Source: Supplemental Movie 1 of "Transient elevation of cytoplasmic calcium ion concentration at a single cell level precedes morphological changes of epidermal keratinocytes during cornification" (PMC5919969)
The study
The authors use two-photon microscopy in living, anaesthetised mice to follow cytoplasmic calcium in keratinocytes (the epithelial cells of the epidermis) at different levels of the epidermis, from the basal layer (the lowest) to the granular layer just beneath the cornified surface.

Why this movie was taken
It is part of the basic description of calcium in the basal layer of undisturbed skin, with no wound or drug. The mice express the calcium sensor GCaMP3 throughout the body (green, brighter when cytoplasmic calcium rises). Blue is second-harmonic signal from dermal collagen; red, where present, is autofluorescence. The text links the movie to ear skin, although its caption does not state the site. It is a single panel, a horizontal view at the level of the basal layer. The printed clock (h:m:s) runs from 0 to 10 min; about 301 distinct frames suggest roughly 2 s per frame, but the interval is not stated. Scale bar 50 µm.

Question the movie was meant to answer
Does the calcium signal in the basal layer of resting skin change over ten minutes, and if so, where, in how many cells, and for how long?

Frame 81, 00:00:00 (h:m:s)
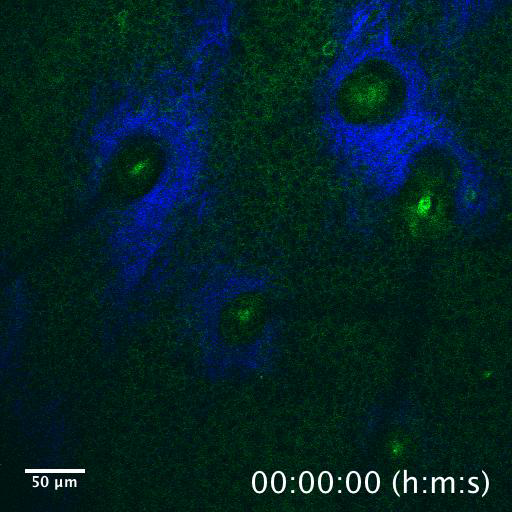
The basal keratinocytes are mostly at low resting calcium in this frame, with weak, fairly even GCaMP3 signal across the sheet and only a few isolated cells standing out. The mesh texture comes from sensor-filled cytoplasm around darker nuclei, since GCaMP3 is largely kept out of the nucleus. Nuclear spacing gives about one cell per 110–120 µm², so very roughly 1,500 cells are in view. These cells are the proliferative layer of the epidermis, resting on the basement membrane above the dermis. Dermal collagen, seen by its second-harmonic signal, wraps round to oval profiles that the movie's opening diagram labels as hair follicles; the straight dark strips are shadows of hair shafts lying above the sheet. Collagen elsewhere is patchy, so the optical plane probably dips into dermis around the follicles.

In keratinocytes generally, pumps hold cytoplasmic calcium low by exporting it or loading it into the endoplasmic reticulum. Release through IP3 receptors, or entry through membrane channels, can raise it within seconds, and ATP or gap junctions can pass the signal to neighbours. The movie asks whether undisturbed basal cells do this spontaneously, singly or together.

The brightest signal sits in the follicle centres, where hair shaft autofluorescence could contribute, so it need not mean high calcium. A few small bright spots and rings lie outside them; one frame cannot tell a brief calcium rise from a constantly bright structure.

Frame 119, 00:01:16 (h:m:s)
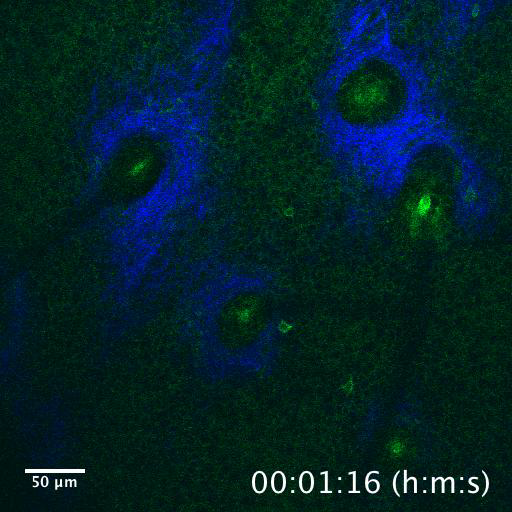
Individual basal cells are raising their calcium spontaneously, each on its own schedule and a few at once, while the surrounding sheet stays at rest. Isolated cell-sized GCaMP3 rings, about 10 µm across with a dark nuclear centre, appear at scattered sites. One between the follicles doubles its signal over about 4 s from 0:38 and is nearly gone by 1:04. Another, below the lower follicle, rises at 0:50 and is still bright at 1:16, so transients last anything from several seconds to 26 s or more. The follicles and collagen hold position, which argues against focus drift.

The ring near the upper follicle at time zero was gone within 12–16 s, so it was such a transient; the one in collagen beside the right-hand follicle persists.

Neighbours do not visibly follow most of these cells, which fits other mouse skin, where about two thirds of basal calcium events are single cells (PMC10140546). Each cell probably releases its own stores, then pumps calcium away. Because the sensor is body-wide, some flashing cells could be resident immune cells.

Inside the right-hand follicle, a spot beside the bright core rises slowly from about 0:20, peaks near 0:50 and fades by 1:16 while the core stays constant, so a follicle cell probably raises its calcium too.

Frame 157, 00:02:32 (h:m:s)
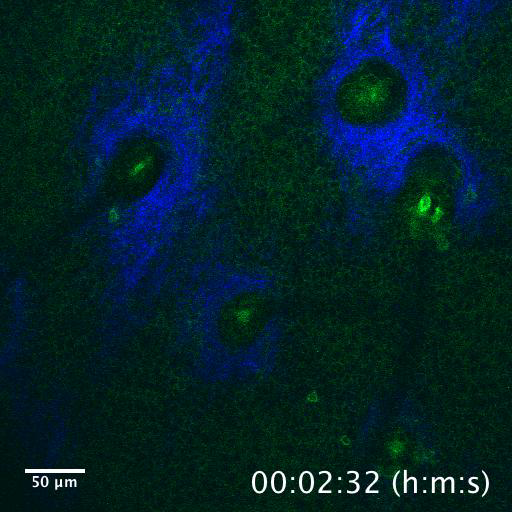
Basal keratinocytes keep firing calcium transients, mostly one by one, and the active set turns over almost completely within the interval. The three cells lit between and below the follicles at 1:16 are all back at rest by 2:32, while others have risen, including one beside the left follicle and two near the lowest one. An elongated cell between the upper follicles doubles its signal within about 2 s at 1:32, holds an unbroken plateau and is back at rest by about 2:14. Some cells thus keep calcium high for about 40 s, probably by continued release or entry against the pumps. Apparently two touching cells beside the lower follicle rise together at 1:50 and fade by 1:56.

A second cell about 20 µm from the elongated one joins it at 2:04–2:06, and another lights slightly further on at 2:20. This could be local ATP signalling, but the cells between stay dark, so chance is equally plausible.

Inside the right-hand follicle, the spot that faded by 1:16 rises again from about 2:10 and peaks near 2:32, with collagen unmoved. A profile on the opposite flank of the core brightens in between, near 1:50. Follicle cells therefore probably raise calcium repeatedly, while the unchanging core may be largely autofluorescence.

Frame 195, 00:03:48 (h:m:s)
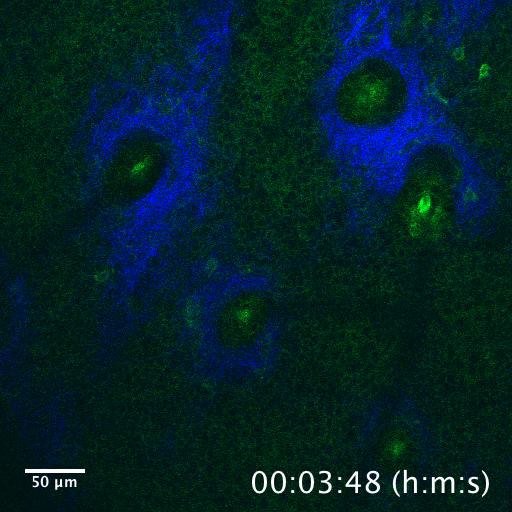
Basal keratinocytes continue to turn over their calcium transients, now with a loose cluster beyond the upper right follicle. One cell there is up from 3:02 and another about 65 µm away from 3:14. A third, about 25 µm from the second, jumps up at 3:36 and is already dimming at 3:48, while the second stays high throughout. The in-between cell fires last, and the cells around it stay dark, so this is not an advancing wave; shared sensitivity, weak ATP signalling or chance could explain it. The first cell, nearly at rest by 3:34, brightens again around 3:40–3:48, so one basal cell can fire twice within a minute.

Two touching cells at the edge of the left follicle's collagen rise together at 3:14–3:16 and fade over the next 30 s, as expected if neighbours share calcium, IP3 or an ATP pulse. A thin, curved profile also brightens at the collagen edge. It could be a keratinocyte cut obliquely or a cell with processes, such as a dendritic immune cell.

Inside the right-hand follicle, the spot is fading by 2:58 and gone by 3:10, while the opposite flank brightens to a peak near 3:26. The bright core and the collagen-embedded ring stay constant for minutes, so they probably reflect steady brightness rather than calcium release.

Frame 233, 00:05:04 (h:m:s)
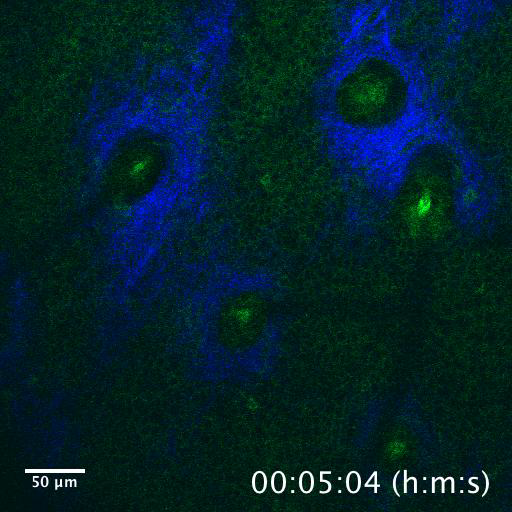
Basal keratinocytes still fire mostly alone, but touching cells are now seen rising both together and in sequence. Beside the collagen between the upper follicles, two adjacent rings are dark at 4:36, both bright at 4:38 and both off by 4:44. Between the lower and upper follicles, one cell is up from about 4:20 and fading by 4:38; at 4:40 its touching neighbour lights while it brightens again, and both are at rest by 4:46. Such timing could reflect calcium or IP3 passing through gap junctions, a shared ATP pulse, or sister cells with similar store content. The signal spreads no visible distance beyond them, so any coupling is very local.

The bright cell beyond the upper right follicle, up since 3:14, holds a continuous plateau until about 4:12 and is off by 4:26, over a minute in all, probably sustained by continued release or entry. Scattered cells elsewhere rise and fall, leaving only a few faint ones by 5:04.

Inside the right-hand follicle, the repeating spot returns by 4:00, peaks near 4:12 and is gone by 4:44, about 100 s after its previous peak. The opposite flank again brightens as it fades, peaking near 4:46. Two follicle cells may therefore be cycling out of step.

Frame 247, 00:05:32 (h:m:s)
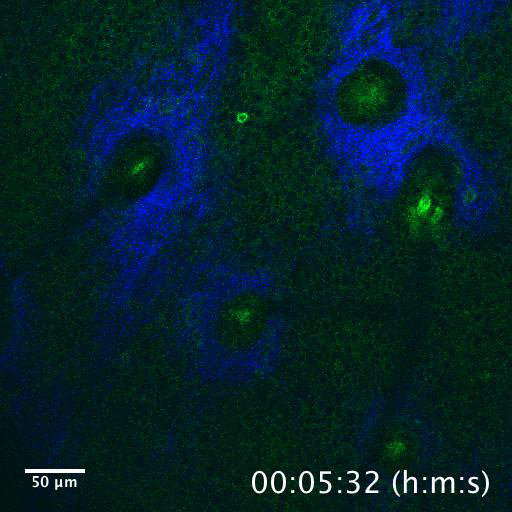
Basal keratinocytes go on firing alone, and one now shows how fast a transient starts. A cell between the left and upper right follicles is indistinguishable from its neighbours at 5:18, has doubled its GCaMP3 signal by 5:20, and climbs to nearly three times baseline by 5:32 while the surrounding cells remain dark. A rise within about 2 s followed by a plateau would fit regenerative release through IP3 receptors, probably with continued release or entry holding calcium up against the pumps. Toward the lowest follicle, two other cells are up by 5:08 and 5:14. Each loses its signal gradually, over 10–20 s, so onset is much faster than recovery; both are near rest by 5:32, and the active set has again turned over.

Inside the right-hand follicle, the repeating spot is back by 5:22 and brighter at 5:32, with the core and collagen steady. Its four rises reach half height near 0:22, 2:10, 3:54 and 5:20, about 85–110 s apart. That regularity suggests a slow calcium oscillation in a follicle cell, perhaps set by store emptying and refilling.

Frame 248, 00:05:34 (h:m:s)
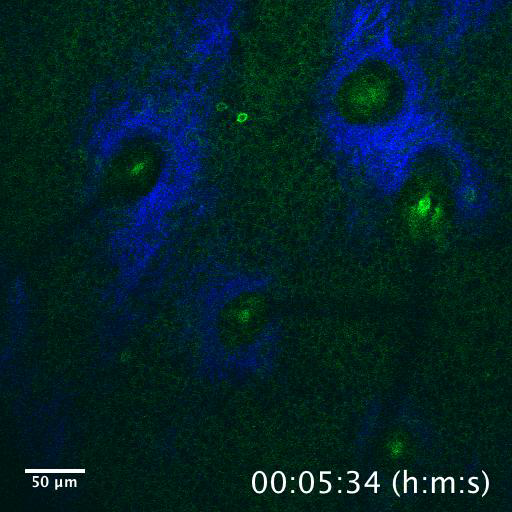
A second basal keratinocyte has just raised its calcium close to the one that fired at 5:20. No ring stands out at its site at 5:32, but a faint, complete GCaMP3 ring is there at 5:34, on the side toward the left follicle's collagen. Its signal nearly doubled in about 2 s, consistent with fast store release, though the focal plane also shifts slightly between these two frames and could have sharpened the onset. The ring is still dim, so the cell may be early in its transient or only weakly activated.

The first cell remains high, about 14 s into its plateau. The two centres lie about 20 µm apart, with no lit cell between them. That gap and the 12–14 s delay argue against a simple gap-junction relay; delayed ATP signalling or chance remains possible.

Inside the right-hand follicle, the repeating spot stays as bright as at 5:32 despite the shift, so its current rise continues.

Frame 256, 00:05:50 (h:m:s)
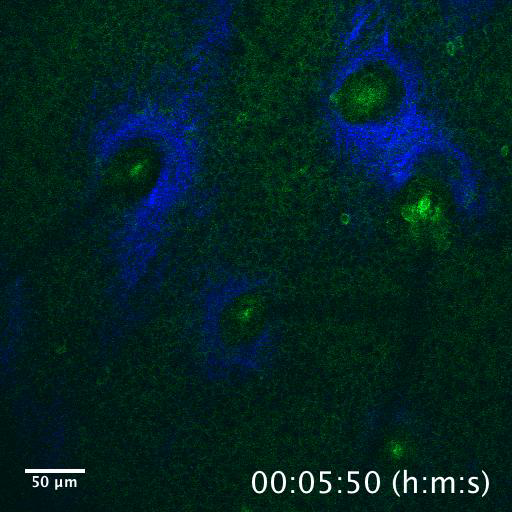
Basal keratinocytes show transients of very different length, and another touching pair has now risen together. The cell that fired at 5:20 holds its plateau to about 5:42, then dims gradually until it is barely visible at 5:50. A rise within 2 s and a decline over about 10 s fit rapid store release followed by slower pumping. Its weaker neighbour from 5:34 is gone by 5:40, so its release was probably small and soon cleared.

Beyond the upper right follicle, two adjacent cells are faint at 5:42, bright at 5:44 and still up at 5:50. Another pair makes gap-junction coupling or shared ATP more plausible, still without wider spread. Left of the right-hand follicle, one cell lights faintly at 5:36 and another about 25 µm away by 5:38; only the second persists. A cell at the wall of the upper right follicle is also up from about 5:36.

Inside the right-hand follicle, the flank opposite the repeating site brightens steadily from about 5:36, as it has before while the site's rise matured. The focal plane steps again near 5:48–5:50, but most of this rise precedes the step, so calcium is the likelier cause than depth.

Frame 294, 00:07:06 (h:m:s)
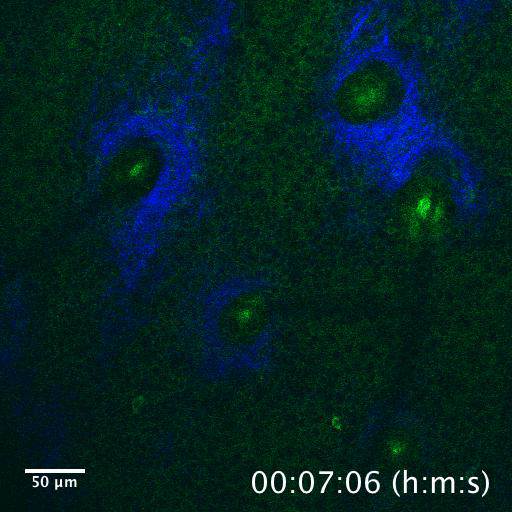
Basal keratinocytes still fire alone or in small local groups, and the active set has again been replaced. The pair beyond the upper right follicle is off by 6:02, within 20 s of its rise at 5:42. Another small cluster, apparently two touching cells, lights below the right-hand follicle at 6:14–6:16, one cell just ahead of the other, and is off by 6:20. Recurring pairs strengthen the case for very local coupling or shared ATP, although the cells around them again stay dark. One cell in the lower part of the sheet, away from the follicles, jumps up at 6:44, holds its plateau for over 20 s and is fading by 7:06, when another, near the lowest follicle, has newly risen. A faint ring beside the right-hand follicle persists from 6:28, probably a weak but sustained elevation.

Inside that follicle, the flank opposite the repeating site fades by 6:16 and is indistinct by 6:28, with the collagen steady over that time, which supports a real transient. The repeating site itself reached its low point near 6:28 and has been climbing again since about 6:40. This fifth rise keeps to its slow rhythm, so a sustained oscillation in a follicle cell is now more likely than chance repeats.

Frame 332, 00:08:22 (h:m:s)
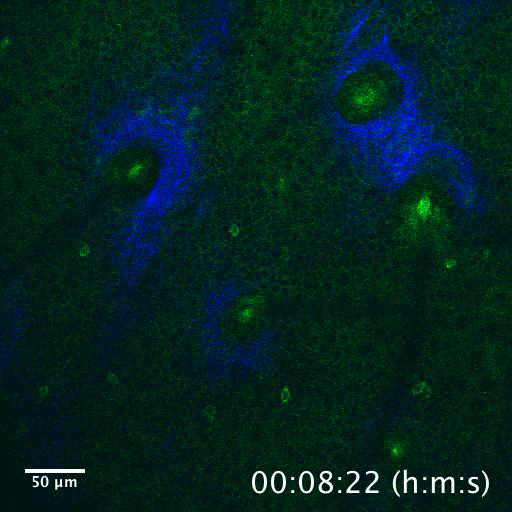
Basal keratinocytes keep replacing their active set, and the number active at once varies, with roughly ten scattered cells up at 7:32 and eight at 8:22. Most lie well apart, and their spacing in time looks like independent store releases rather than a shared signal sweeping the sheet.

Touching cells again behave differently. A pair beside the upper right follicle is bright by 7:18; one cell fades by 7:32, while its partner stays high past 7:50 and is off by 7:56. If they started together through gap junctions or ATP, each still seems to end its own transient, probably by its own pumping and channel closure. Near the lowest follicle, the cell that rose at 7:04 is joined at 7:12 by a brighter touching neighbour, which outlasts it until about 7:44. Left of the left follicle, a cell up at 7:26 is followed by a touching one at 7:32. Delays of 6–8 s fit a signal handed from cell to cell, though it stops after one step.

Inside the right-hand follicle, the repeating site peaks near 7:16 and falls to a low near 8:00, continuing its cycle. The collagen-embedded ring weakens in step with a small focal shift at 7:50, so it remains a steadily bright structure rather than a calcium transient.

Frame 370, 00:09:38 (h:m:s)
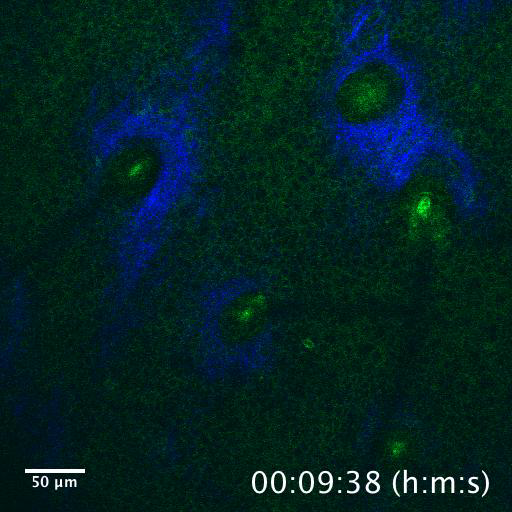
Basal keratinocytes end this interval almost entirely at rest: the roughly eight cells up at 8:22 have cleared their calcium, and by 9:38 only one clear GCaMP3 ring remains in the sheet, beside the lower follicle, up since 9:20. Firing had not run down steadily, because several new cells lit at 9:04–9:24, so the count probably fluctuates as independent cells fire and recover.

A touching pair midway between the follicles is dark at 9:00, bright in both cells by 9:06 and off by 9:30. Near the left follicle, calcium instead rises in sequence: one cell lights at 9:10, a faint neighbour shows by 9:14 and another touching cell by 9:16, and all fade by 9:24. This looks like a signal handed between direct neighbours through gap junctions or ATP, and it dies out within about three cells.

In the right-hand follicle, the flank opposite the repeating site is bright at 8:48 and 9:00, then indistinct by 9:12. A ring about 20 µm away at the follicle's edge rises at about 8:38 and is gone by 9:08. The repeating site peaks again near 8:56, so this time three follicle cells are up together. The shared timing could reflect a local ATP signal, though one coincidence cannot exclude chance.

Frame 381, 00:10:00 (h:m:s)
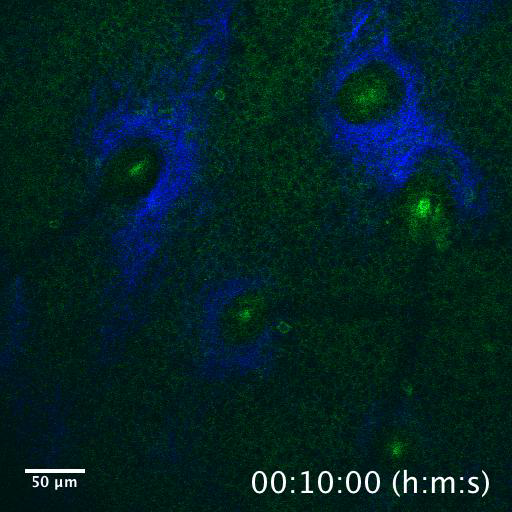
Basal keratinocytes resume firing after the lull, and these transients are brief. A cell against the upper right follicle's collagen is dark at 9:42, bright at 9:46 and 9:48, and off by 9:52. Between the follicles, a small spot lights at 9:54 and a ring touching it at 9:56, and both are gone by 10:00, consistent with small store releases quickly pumped away.

One cell beside the lower follicle lights at 9:46, dims at 9:48, is at rest by 9:52 and rises again by 9:58. The same basal cell can thus fire twice within about 12 s. That differs from the cells that held calcium up for 40 s or more, whose signal never dropped between successive 2 s frames, so brief repeated spikes and true plateaus both occur.

At 10:00 about four separated cells are up. A cell at the lower follicle's edge also cleared its calcium, distinct to 9:46 and gone by 10:00. Over ten minutes, resting basal calcium has changed in single cells and in groups of two or three touching cells, for a few seconds to just over a minute, without any visible wave across the sheet.

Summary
Basal keratinocytes keep cytoplasmic calcium low and even, and scattered cells break that rest with brief rises. In keratinocytes generally, store release or channel entry raises calcium and pumps clear it; this movie shows only the calcium. At 0:00 the sheet is mostly quiet. By 1:16 isolated GCaMP3 rings come and go, and by 2:32 a different set is active. A loose cluster fires at 3:02–3:48, without the order of a travelling wave. One cell doubles its signal between 5:18 and 5:20, holds a plateau, then fades over about 10 s, so onset is faster than recovery. Touching cells rise together (3:14, 4:38, 5:44, 9:06) or in sequence with delays of seconds (7:04–7:12, 9:10–9:16), but recruit no more than about three cells. Activity fluctuates: about ten cells at 7:32, one clear ring at 9:38, about four at 10:00. Inside the right-hand follicle, one site brightens six times about 100 s apart, while its bright core does not pulse. The collagen-embedded ring dims only when the focal plane steps (about 5:34, 5:48 and 7:50), so it is a steadily bright structure.

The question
Yes: calcium changes in resting basal skin, in scattered single cells and some touching groups of two or three, between and beside follicles. Counting by brightness threshold gives about 1 to 13 cells up at once, typically six, which is under 1% of very roughly 1,500 cells in view; some 200 clear transients occur in ten minutes. Most last about 8–25 s, the shortest a few seconds and the longest just over a minute as an unbroken plateau. A few sites fire again, after as little as 12 s. No wave crosses the sheet: the largest lit patch is a few cells, whereas the same measure readily finds the clustered and radially spreading events in the study's other basal-layer movies. The movie answers where and for how long well. The counts depend on threshold, dim cells and three small focal steps. Cell identity is unproven, since GCaMP3 is body-wide.

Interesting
1. Touching cells rise together or seconds apart, and one pair switches off separately (7:32–7:56). In a rough test, such near-simultaneous neighbour onsets were about twice chance but only borderline significant, and cells further apart showed no excess. This could mean gap-junction coupling, a shared ATP pulse or sister cells in the same state. In other mouse skin, loss of connexin 43 left the number of events and the size of local groups unchanged but lengthened transients and disturbed long-range coordination (PMC10140546), so connexin 43 alone may not explain pairs. Test with P2 receptor blockers, loss of other connexins and lineage labels.

2. One site in the right-hand follicle peaks near 0:50, 2:34, 4:12, 5:38, 7:16 and 8:56, and a flank about 25 µm away peaks out of step with it until late in the movie. This suggests slow calcium oscillations in follicle cells. Confidence in the rhythm is fairly high, because four rises occur before or across the first focal step and the core shows no such cycle; the cell type and mechanism are unknown. Test with follicle-specific GCaMP, a calcium-independent reference and volume imaging.

3. Few cells fire, and durations differ greatly. Cell-cycle stage might matter: depleting G2 cells reduces basal calcium signalling, whereas commitment to differentiation changed neither how many cells fire nor how long (PMC10140546). Some firing cells might instead be immune cells. Confidence in the variation is high, in the cause low. Test with K14-driven GCaMP, a cell-cycle reporter and longer imaging.

